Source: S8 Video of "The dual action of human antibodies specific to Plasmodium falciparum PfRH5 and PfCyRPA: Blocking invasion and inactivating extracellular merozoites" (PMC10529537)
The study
The authors film live blood-stage P. falciparum (clonal 3D7 line) with human red blood cells (erythrocytes) and test how antibodies to PfRH5 and PfCyRPA, two members of a parasite protein complex needed for infecting erythrocytes, affect the behaviour of merozoites, the small parasite forms released from a mature schizont.

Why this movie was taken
It is one of a series, each with a different antibody or dose, compared with a control antibody against Ebola virus (EBL 040). Here the medium contains Cy.007 Fab, the antigen-binding fragment of an anti-PfCyRPA antibody, at 133 μg/mL. Filming covers merozoite egress from a schizont among erythrocytes. Single panel, greyscale live cell microscopy; no fluorescent marker is described for this movie. The printed clock runs from -3 s to 597 s; playback is 10x live speed. No scale bar is visible in the supplied frames.

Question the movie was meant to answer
With this Fab present, how do released merozoites interact with erythrocytes, do any enter them, and does the appearance of merozoites inside or outside erythrocytes change over about 10 min?

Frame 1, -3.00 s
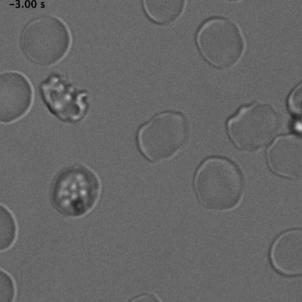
The system is the step that carries blood-stage *P. falciparum* from one erythrocyte to the next. A mature schizont, the infected cell nearest the crumpled one, is packed with daughter merozoites, which appear as a cluster of refractile grains beside a dark residual body of haemozoin, the crystal left from haemoglobin digestion. The schizont is still round and closed, so egress has not happened, though the clock implies it is seconds away. A paler second rim shows along one side of it, probably an uninfected erythrocyte lying against or beneath it, which would be the first host the merozoites meet.

From other work, proteases then break down the vacuole and host membranes. Freed merozoites attach, strongly deform the erythrocyte through EBA and PfRh ligands, engage basigin through the PfRH5 complex, then form a tight junction and enter (PMC4344246). Cy.007 Fab binds PfCyRPA, a member of that complex, so the expected result is deformation without entry. Being monovalent, a Fab should not crosslink merozoites.

The other potential hosts are the surrounding smooth, clear erythrocytes. A few already have notched or angular edges, so later deformation must be judged against this baseline. The crumpled, granular cell was misshapen before release; it may be damaged or previously infected, but its identity is uncertain.

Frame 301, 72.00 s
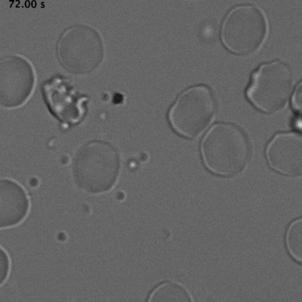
The schizont ruptures between -0.5 and 0.75 s and its merozoites scatter within about 9 s, so egress is fast with Cy.007 Fab present. The erythrocyte beside it is left at the release site and is attacked at once. At about 11-14 s a merozoite sits in a sharp inward notch of its rim while others overlie it or touch the edge; by about 16 s the notch has relaxed. This is the movie's clearest merozoite-driven deformation. From about 24 to 37 s the host is strongly cupped, while one merozoite stays on its upper rim from about 22 to 44 s before leaving. Cupping could be a second wave of deformation, though tilting would look similar.

No entry follows: the host is smooth and clear by 48 s and shows no crenation by 72 s. Normally internalisation takes about 10 s and most invaded cells crenate roughly half a minute later (PMC4344246). Deformation without entry is what blocking PfRH5 gives in other work (PMC4344246, PMC9712106), so it fits a PfCyRPA block, but one host does not prove it.

Other merozoites tap the nearby oval erythrocyte and leave. One sticks to the lower edge of the crumpled cell at about 63 s and stays, showing that lasting adhesion is possible without visible entry.

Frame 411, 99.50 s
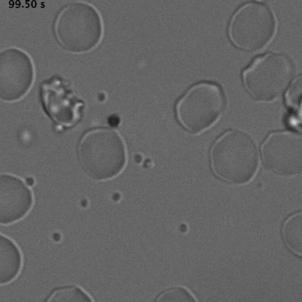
The merozoites remain extracellular and let go of erythrocytes after seconds: this interval shows contact without entry. A bright merozoite lies against the central erythrocyte's rim at about 76-81 s and is separate again by about 86 s, with no wrapping or lasting indentation. Another drifts past that host's opposite rim at about 93-97 s, in the gap beside the crumpled cell.

The longest encounter is at the upper-right erythrocyte. A bright, often out-of-focus merozoite overlaps its edge at 77-79 s, backs off, then lies within its outline from about 86 to 97 s while moving from one side to the far edge. It is gone by 98 s and the host is clear, so the parasite was above or below the cell, not inside it. By 99.5 s another merozoite meets the rim of a left-hand erythrocyte, still outside and without obvious deformation.

In other work the pre-invasion step averages about 10 s and entry about another 10 s (PMC4344246). An 11 s stay without internalisation therefore fits failure before a tight junction, as expected if Cy.007 Fab disables PfCyRPA-PfRH5 function, but passing over a cell without firm attachment would look alike. The haemozoin body also drifts against the central erythrocyte, showing that proximity can arise passively.

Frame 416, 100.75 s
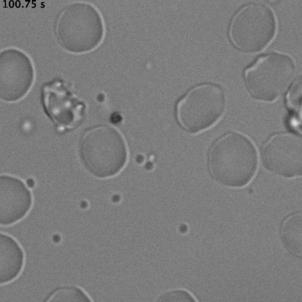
The system is essentially unchanged over this 1.25 s: free merozoites still sit among intact erythrocytes, and none enters. The merozoite touching the left-hand erythrocyte stays on its rim, outside the cell, and the host membrane shows no clear indentation or wrapping around it. That is too short a hold to tell firm attachment from a chance touch, but it makes this contact the one to follow: if PfCyRPA is blocked by the Fab, it should persist or let go without internalisation.

The pair beside the central erythrocyte moves only slightly and stays close together, separate from the host. The haemozoin body and the central erythrocyte also shift by small amounts while staying close to each other. Because the inert crystal moves about as much as the merozoites, passive drift is enough to explain these displacements. The whole field brightens, so the paler erythrocyte interiors do not indicate haemoglobin loss.

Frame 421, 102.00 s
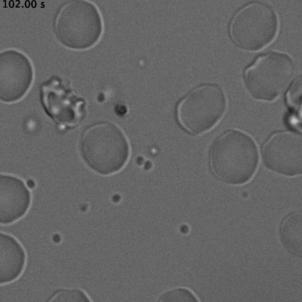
The merozoites still have not entered any erythrocyte, and over this 1.25 s the system is essentially unchanged. The merozoite on the left-hand erythrocyte remains at its rim, outside, while that host stays smooth with no wrapping or pit. Contact has now lasted at least about 2.5 s, which is compatible with weak attachment but still too short to exclude chance. A Fab block of PfCyRPA would allow such holding without progress to a junction, though this contact alone cannot show it.

The haemozoin body has moved slightly off the central erythrocyte, so their closeness was not firm adhesion. The paired merozoites remain together just clear of that host, while a small bright particle beside them drifts away. One free merozoite below the central erythrocyte fades, probably by moving out of focus, since no erythrocyte lies there for it to enter. The field has dimmed again, supporting an illumination change rather than altered haemoglobin.

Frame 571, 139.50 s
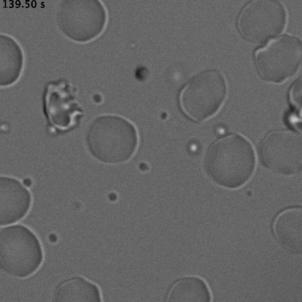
The merozoites are still failing to enter, and the contact I was following now looks loose. The merozoite beside the left-hand erythrocyte hardly moves, yet at about 120-125 s that host draws away from it and later returns, still with no wrapping. The parasite may therefore be settled on the glass, with the erythrocyte drifting against it, rather than firmly attached.

One of the pair beside the central erythrocyte touches its rim near 108 s, flickers at the edge until about 123 s, then drifts off; its partner stays settled just outside, and the host remains clear. A free merozoite below them lifts at about 117 s, changing from a dark to a bright spot. The two mobile merozoites meet in open medium near 130 s. One reaches the right-hand erythrocyte at about 132 s, overlaps its edge at 133 s, slides along the upper rim until about 138 s and sits just off it at 139.5 s. The host is not wrapped around it, so this is a moving contact rather than entry.

A junction would anchor the parasite at one point, so sliding for several seconds fits a Cy.007 Fab block of PfCyRPA before that step. Weak or infrequent attachment would look similar without the control.

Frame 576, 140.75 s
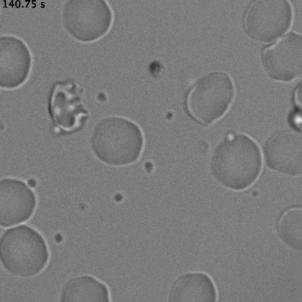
The merozoite at the right-hand erythrocyte is back on its rim without entering. It has been on or beside this host since about 132 s, slid along the upper edge, lay just beyond it at 139.5 s, and now overlaps the rim again while the host keeps its outline, with no clear pit or wrapping. Coming off and returning within seconds suggests a weak tether or diffusion beside the membrane; the parasite looks bright and may be slightly above the cell edge.

Its free neighbour turns from bright to faint and dark in open medium, so it changed focal depth rather than entering a cell. Most cells and settled merozoites shift together, which is field movement, not motility. The haemozoin body moves farther than they do, showing that suspended material drifts passively. The left-hand merozoite keeps its place beside its host, still outside. A Cy.007 Fab block remains plausible: about 9 s of contact has brought no entry, but that is still within the usual pre-invasion time.

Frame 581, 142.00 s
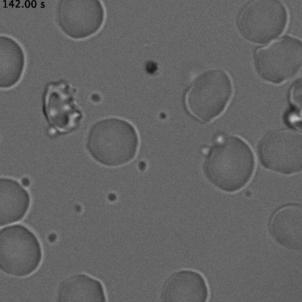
A second merozoite has now reached the right-hand erythrocyte, but neither it nor the first has entered. The free neighbour that was faint and dark in open medium at 140.75 s is probably the bright merozoite now at this host's upper-left edge. Its renewed brightness fits another change in depth, so it is still suspended rather than settled. The first merozoite stays at the rim and sits slightly farther round it, so it is either loosely tethered or drifting beside the membrane. The host's edge looks a little flattened between the two, but with no pit or wrapping, and this is too slight to call parasite-driven deformation.

Most erythrocytes and the settled merozoites again shift together with the field. The left-hand merozoite keeps its place outside its host. Contact without entry still fits Cy.007 Fab blocking PfCyRPA. The first merozoite has been at this host for about 10 s, about the usual pre-invasion time in other work (PMC4344246), while the second has only just arrived.

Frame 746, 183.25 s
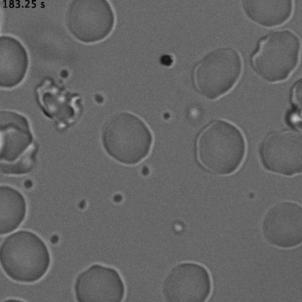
The two merozoites at the right-hand erythrocyte have let go without entering, so both contacts can now be called failed. The first overlaps the upper edge until about 146 s, ending some 14 s on or near this host; the second is off the rim by about 149 s. One then lies free near that host's side and drifts through focus into open medium. The other crosses the gap at 147 s to the tip of the upper neighbour, stays at or near that tip until about 168 s, again without wrapping, and is free in the gap at 183 s. Both hosts are left clear, with no pit or visible parasite. One parasite failing on two cells in succession fits retained ability to touch hosts but not to form a junction.

A third, suspended merozoite touches the far-left erythrocyte near 156-162 s, leaves, and comes to lie as a dark body beside the crumpled cell. The left-hand erythrocyte has drifted off its long-followed merozoite, which stays in place, supporting settling on the glass over firm attachment.

Misshapen, overlapping cells also drift in at the left edge; they arrive folded, so this is not invasion-driven deformation. Repeated release fits Cy.007 Fab blocking PfCyRPA, though passive collisions would look similar.

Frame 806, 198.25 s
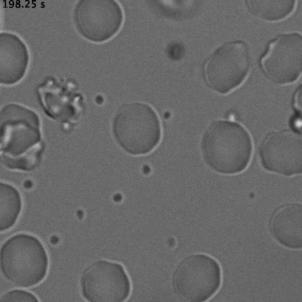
The merozoites are still meeting cells without entering them, about three minutes after egress. The one in the gap above the right-hand erythrocyte reaches that host's rim near 186 s, shifts along and slightly off it, then rests bright on its upper edge from about 195 s. The host shows no clear pit or wrapping, so this second touch fits weak tethering or repeated collision, not a junction.

The central erythrocyte lies against a stationary merozoite below it for much of about 185-196 s, then moves clear. That parasite stays behind, so this meeting reflects host movement and no firm bond formed.

The merozoite beside the crumpled cell does not stay put: it fades near 188 s and probably reappears as the bright grain on that cell's upper edge. Attachment is possible, but so is lodging on an irregular surface. Continued contact without internalisation remains consistent with Cy.007 Fab blocking PfCyRPA, though infrequent productive contact is not excluded.

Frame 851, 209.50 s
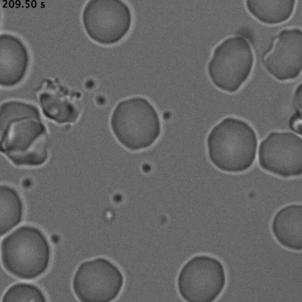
The merozoites still fail to turn contact into entry. The one resting on the right-hand erythrocyte's upper rim has let go by 199.5 s and drifts across the gap, dimming as it leaves focus. Its host keeps no pit or visible parasite, so this repeat contact also ended reversibly, before any junction could hold it.

The bright grain on the crumpled cell leaves too, probably becoming the dark merozoite beside that cell from about 204 s, so it was only loosely lodged. Below the central erythrocyte, a merozoite that looked settled turns bright and drifts in open medium, showing that some seemingly settled parasites remain mobile.

A dark, defocused body, probably the haemozoin residue, crosses the upper-right erythrocyte and emerges at its far rim by 209.5 s; it passed above or below, not inside. The sharper, darker cell edges at the end appear field-wide, indicating refocusing. Failed attachment fits a Cy.007 Fab block of PfCyRPA, but passive collisions remain possible.

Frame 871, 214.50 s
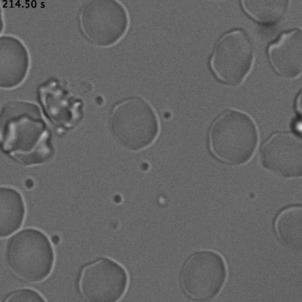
The merozoites remain outside the erythrocytes, and the new contact comes from host movement. The lower-left erythrocyte drifts against a merozoite that hardly moves, bringing its rim up to the parasite by 214.5 s with no pit or wrapping, so it is too early to call this attachment.

The upper merozoite beside the crumpled cell fades from 212 s to a faint ring while its neighbour stays visible. It probably left the focal plane, since no intact erythrocyte lies there for it to enter. In open medium below the central erythrocyte, one merozoite turns from faint and dark to bright as it drifts, and another bright one fades, so both are still suspended. The probable haemozoin residue drifts on to the next erythrocyte, again passively.

Many erythrocytes pale together but keep their outlines, which fits a focus change rather than haemolysis. Lack of entry still fits Cy.007 Fab blocking PfCyRPA, but these passive encounters add little evidence.

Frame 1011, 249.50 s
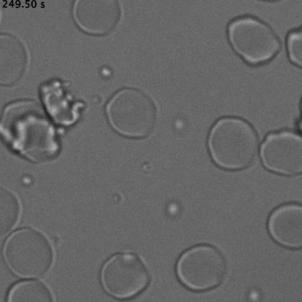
The merozoites remain without visible entry over four minutes after egress, though one new contact is unresolved. A suspended merozoite reaches the upper edge of the lower-central erythrocyte by about 232 s, hovers just off it, and from about 240 s repeatedly lies on or over the rim, shifting along it; at 249.5 s it overlaps the edge. Its host had a corner at its upper edge before the parasite arrived and shows no wrapping or lasting pit, so the bright parasite probably lies on or above the membrane; a spot just inside the outline is not proof of entry.

At the central erythrocyte, a bright merozoite, probably the one long beside it, touches the rim at about 241-247 s and is clear of it by 248 s, another reversible contact. The host's angular edge faces the other way, so this parasite did not evidently cause it.

The upper merozoite near the crumpled cell and the long-followed left-hand one both turn bright late, apparently lifting; both were probably only loosely settled. The many fainter merozoites mostly reflect refocusing: settled parasites and cell edges all change together early in this interval. Reversible contact still fits Cy.007 Fab blocking PfCyRPA, but chance collision remains possible.

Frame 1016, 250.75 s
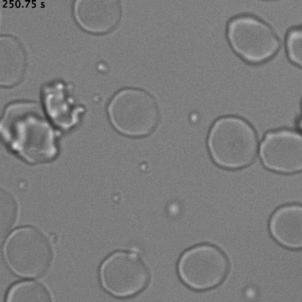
The merozoite at the lower-central erythrocyte has not entered. It has slid a short way along the upper rim and now straddles the edge, with part of it outside the outline, so the spot seen within the outline at 249.5 s was a parasite on or above the membrane. Its host stays round apart from a slight irregularity under the parasite, too small to call deformation. Sliding fits loose tethering or drift better than a tight junction, which would anchor the parasite at one point.

The merozoite that touched the central erythrocyte moves farther away, toward the right-hand erythrocyte, and comes into sharper focus without reaching it. The left-hand merozoite I described as lifting is already faint again, so it either bobbed briefly or the focus shifted.

Reversible contact again fits Cy.007 Fab blocking PfCyRPA, but this short interval adds little.

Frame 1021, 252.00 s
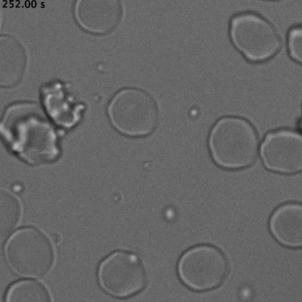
The merozoites are still not clearly entering, but the lower-central erythrocyte needs following. Its parasite, which straddled the rim at 250.75 s, is now a compact bright spot just within the outline. Because it crossed the same edge moments ago, it probably lies over the membrane, and 1.25 s is too short to infer entry. The host has become more angular, with a flattened side near the parasite but no pit or wrapping. That could be weak merozoite-driven deformation, but other corners lie away from the contact, so tilting is as likely.

The left-hand merozoite brightens again and moves close to the left-edge erythrocyte, while the merozoite near the crumpled cell dims. These opposite changes argue against a shared focus shift, so individual bobbing now better explains the earlier flicker. The merozoite between the central and right-hand erythrocytes drifts on without contact. A Cy.007 Fab block of PfCyRPA remains plausible, but the moving contact is unresolved.

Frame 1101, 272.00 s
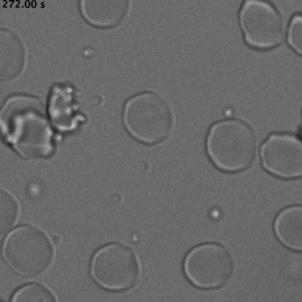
The merozoites make three contacts and release all three, so the lower-central one left open at 252 s now counts as failed. That parasite moves back to the rim by about 253 s, sits at or just outside it for several seconds, and is clear of the membrane at 272 s. Its host is left empty, confirming that the spot within the outline lay over the cell.

The left-hand merozoite reaches the left-edge erythrocyte at about 253 s and shifts along its rim until about 263 s, then drifts off and out of focus. The one I described as passing without contact reaches the right-hand erythrocyte near 257 s, detaches by 262 s, and hovers close above it at 272 s.

No host shows wrapping or a lasting pit. The central erythrocyte becomes more angular with no merozoite touching it, which weakens parasite-driven deformation as the cause of similar corners elsewhere.

Contacts lasting up to about 10 s fit failure before a junction, as expected if Cy.007 Fab disables PfCyRPA, but passive collision or declining merozoite viability more than four minutes after egress could look the same.

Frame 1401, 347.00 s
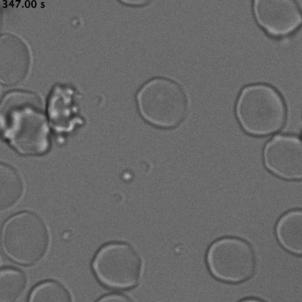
The free merozoites still produce only reversible contacts, now nearly six minutes after egress, but one erythrocyte does hold a parasite. The bottom-left cell contains a small dark body from about 272 s, as more of it drifts into view, and by about 280-330 s the body is forked or bar-shaped and changes from frame to frame. This looks like an internal, amoeboid ring-stage parasite. It is already irregular when it can first be seen clearly, so it is probably older than this egress; early entry outside the field cannot be excluded.

One merozoite sits beside the lower-left erythrocyte's rim from 272 to about 334 s with no wrapping, then lies clear and brighter at 347 s. The parasite barely moved until then, so it may have rested on the glass rather than bound the cell.

Suspended merozoites touch the lower-central erythrocyte near 292-295 s and the right-hand erythrocyte near 312-315 s, and others pass the far-right cell near 295 s and the right-edge cell near 334 s; all leave. A blurred particle, probably a merozoite, lies at the upper-right erythrocyte, unresolved.

This still fits Cy.007 Fab blocking PfCyRPA, but fading merozoite competence becomes an increasingly plausible contributor.

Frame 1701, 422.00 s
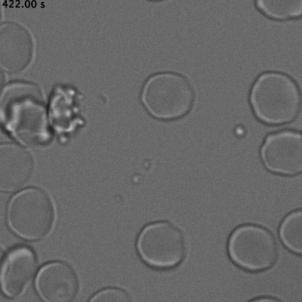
The merozoites still show no lasting entry about seven minutes after egress, but one encounter briefly resembled it. A suspended merozoite touches the side of the lower-right erythrocyte at about 362-365 s, then lies as a bright spot over that cell from about 367 to 387 s. It fades near 390 s and a blurred spot appears beyond the far rim by about 394 s, while the host is left clear. The parasite therefore crossed above or below the membrane; one that had entered should remain inside.

Another merozoite probably crosses open medium and reaches the gap beside the right-hand erythrocyte and its lower neighbour by 422 s, touching neither. A third hovers in open medium and ends beside a settled merozoite. The blurred particle at the upper-right erythrocyte is gone by 359.5 s, so that contact did not last either. The elongated erythrocyte at the lower left is probably tilted, as no merozoite is visible on it.

The bottom-left erythrocyte still carries its internal spot, now compact and pale, as it drifts farther into view.

These encounters fit Cy.007 Fab blocking PfCyRPA, but passive drift and ageing merozoites make late failures weak evidence.

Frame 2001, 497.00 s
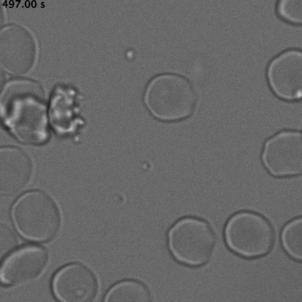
The merozoites are still suspended and meeting hosts, but no entry is seen more than eight minutes after egress. The merozoite in the right-hand gap touches the upper erythrocyte's rim near 434 s and again at about 442-449 s, leaves, and is probably the one back at the edge from about 482 s. At 497 s it overlaps the lower rim with no wrapping or pit. A free merozoite that hovered beside one of the settled pair touches the central erythrocyte's rim at about 467-473 s, then passes over or under that host as a haze at about 479-487 s and emerges on the far side; the host stays clear.

The two settled merozoites keep their places and compact shape, while one long beside the crumpled cell lifts at about 464 s and drifts away. The merozoite lodged on the crumpled cell's lower edge since 63 s begins to shift at about 487 s and is loose by 497 s, so about seven minutes of adhesion also ended without visible entry.

The internal spot in the bottom-left erythrocyte travels with that cell throughout. Elsewhere, reversible contact still fits Cy.007 Fab blocking PfCyRPA, though ageing merozoites would look similar.

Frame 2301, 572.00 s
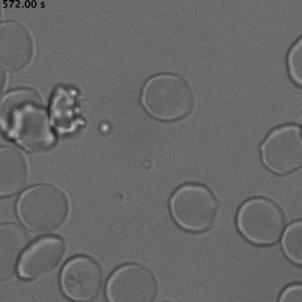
The free merozoites remain unable to convert contact into entry, now more than nine minutes after egress. The one overlapping the right-hand host's lower rim at 497 s is gone from it by about 502 s, and that cell shows no pit or visible parasite while it stays in view. The haze beside the central erythrocyte sharpens into a merozoite-like spot that drifts away, so it had not entered. The merozoite that came loose from the crumpled cell probably wanders into open medium by about 519-534 s, returns to touch the lower edge at about 543-548 and 553-560 s, and is free again by 567 s. It can still touch this surface but no longer stays. The two settled merozoites remain outside cells, compact and without projections.

The spot in the bottom-left erythrocyte changes from compact and bright to dark and irregular from about 534 s, with parallel bars near 552-557 s, and keeps travelling with its host. It had an irregular form around 280-330 s too, so this is a repeated change of shape or orientation, as expected of an amoeboid ring-stage parasite inside the cell. Its arrival was not seen, so it is not evidence of invasion under Cy.007 Fab. The other contacts still fit a PfCyRPA block, with ageing merozoites a serious alternative.

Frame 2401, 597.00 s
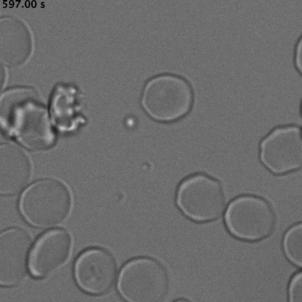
The last mobile merozoite makes one more reversible contact, so the movie ends with no observed entry. This parasite, the one released from the crumpled cell's edge, crosses open medium and reaches the rim of the central erythrocyte by 584.5 s. It shifts down along the rim, is still touching at about 593 s, and is free again by 597 s. Its host shows no pit or wrapping, so the roughly 9 s contact fits weak adhesion or passive drift, not a tight junction. This is the same erythrocyte that lay beside the schizont and was notched and cupped just after egress; it ends the movie clear of any visible parasite.

The two settled merozoites stay outside cells and compact, while the lower-central erythrocyte sharpens its corners with no visible parasite on it, suggesting tilting or host-cell ageing. The irregular body in the bottom-left erythrocyte still travels with it as an internal parasite of unseen origin.

Together, egress, early deformation, repeated contact and release fit Cy.007 Fab blocking PfCyRPA before junction formation. The control antibody and repeated egress events are needed to exclude infrequent productive contact, and merozoite ageing weakens these late failures as evidence.

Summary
Merozoites must leave a spent erythrocyte and enter a new one quickly. From other work, they attach, strongly deform the host, use the PfRH5-PfCyRPA complex to engage basigin, then form a tight junction and enter (PMC4344246). Here a schizont ruptured between -0.5 and 0.75 s and scattered its merozoites within about 9 s. The erythrocyte beside it was attacked at once: a merozoite sat in a sharp notch of its rim at about 11-14 s, and the cell was cupped at about 24-37 s, then smooth and clear by 48 s. Tilting could explain the cupping but hardly the notch. Later contacts were gentler and ended, as at the upper-right host (86-97 s), the right-hand host (132-149 s and 186-199 s), the lower-central host (about 240-260 s) and the release-site host again (467-473 s and 584-593 s). Spots over cells, for example at 367-387 s, later left, so those merozoites were above or below the membrane. I saw no entry and no crenation following contact. Deformation without entry is also seen when PfRH5 or its partners are blocked (PMC4344246, PMC9712106), so this fits Cy.007 Fab stopping merozoites before a junction, though passive drift explains many late contacts.

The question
With this Fab present, released merozoites deformed one erythrocyte early and met others repeatedly, and I saw none enter. In the EBL 040 control movie of this study, a merozoite is inside a host within about a minute of egress, stays there and becomes a ring. Merozoites outside cells did not visibly change form: the two settled ones stayed compact to 597 s, and their change from dark spots to faint crescents at about 213-225 s coincided with refocusing. In a companion movie with another anti-PfCyRPA antibody, Cy.009 IgG, some extracellular parasites send out projections after about 4 min, which I did not see here.

The movie answers partly. Fewer merozoites are visible at 597 s than were released; some left the field or focus, so their fates are unknown. One bottom-left erythrocyte holds an internal parasite, but its arrival was not seen. One egress event cannot give an invasion rate, so attributing the lack of entry to the Fab needs repeated events beside the control.

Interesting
1. The bottom-left erythrocyte contains a body that travels with it and is irregular at about 280-330 s, compact later, and irregular again from about 534 s. This resembles an amoeboid ring-stage parasite. Confidence is fairly high that it is internal and moderate that it predates this egress. DNA and membrane dyes before egress could decide.

2. A merozoite stuck to the crumpled cell at about 63 s and stayed until about 487-497 s without visible entry, then came loose. Contacts with smooth hosts lasted only seconds to about 20 s. The damaged surface may simply trap parasites, or adhesion may persist where entry is blocked. Confidence is high for the event and low for the cause. Comparing Fab, whole IgG and control, with inert beads as a drift measure, would test it.

3. Some erythrocytes gain corners without visible merozoite contact (the lower-central one had a corner before its merozoite arrived at 232 s). This could be tilting, cell ageing, or a response to released parasite material. Confidence is low. Parasite-free chambers, schizont supernatant, calcium imaging and three-dimensional imaging could separate these.

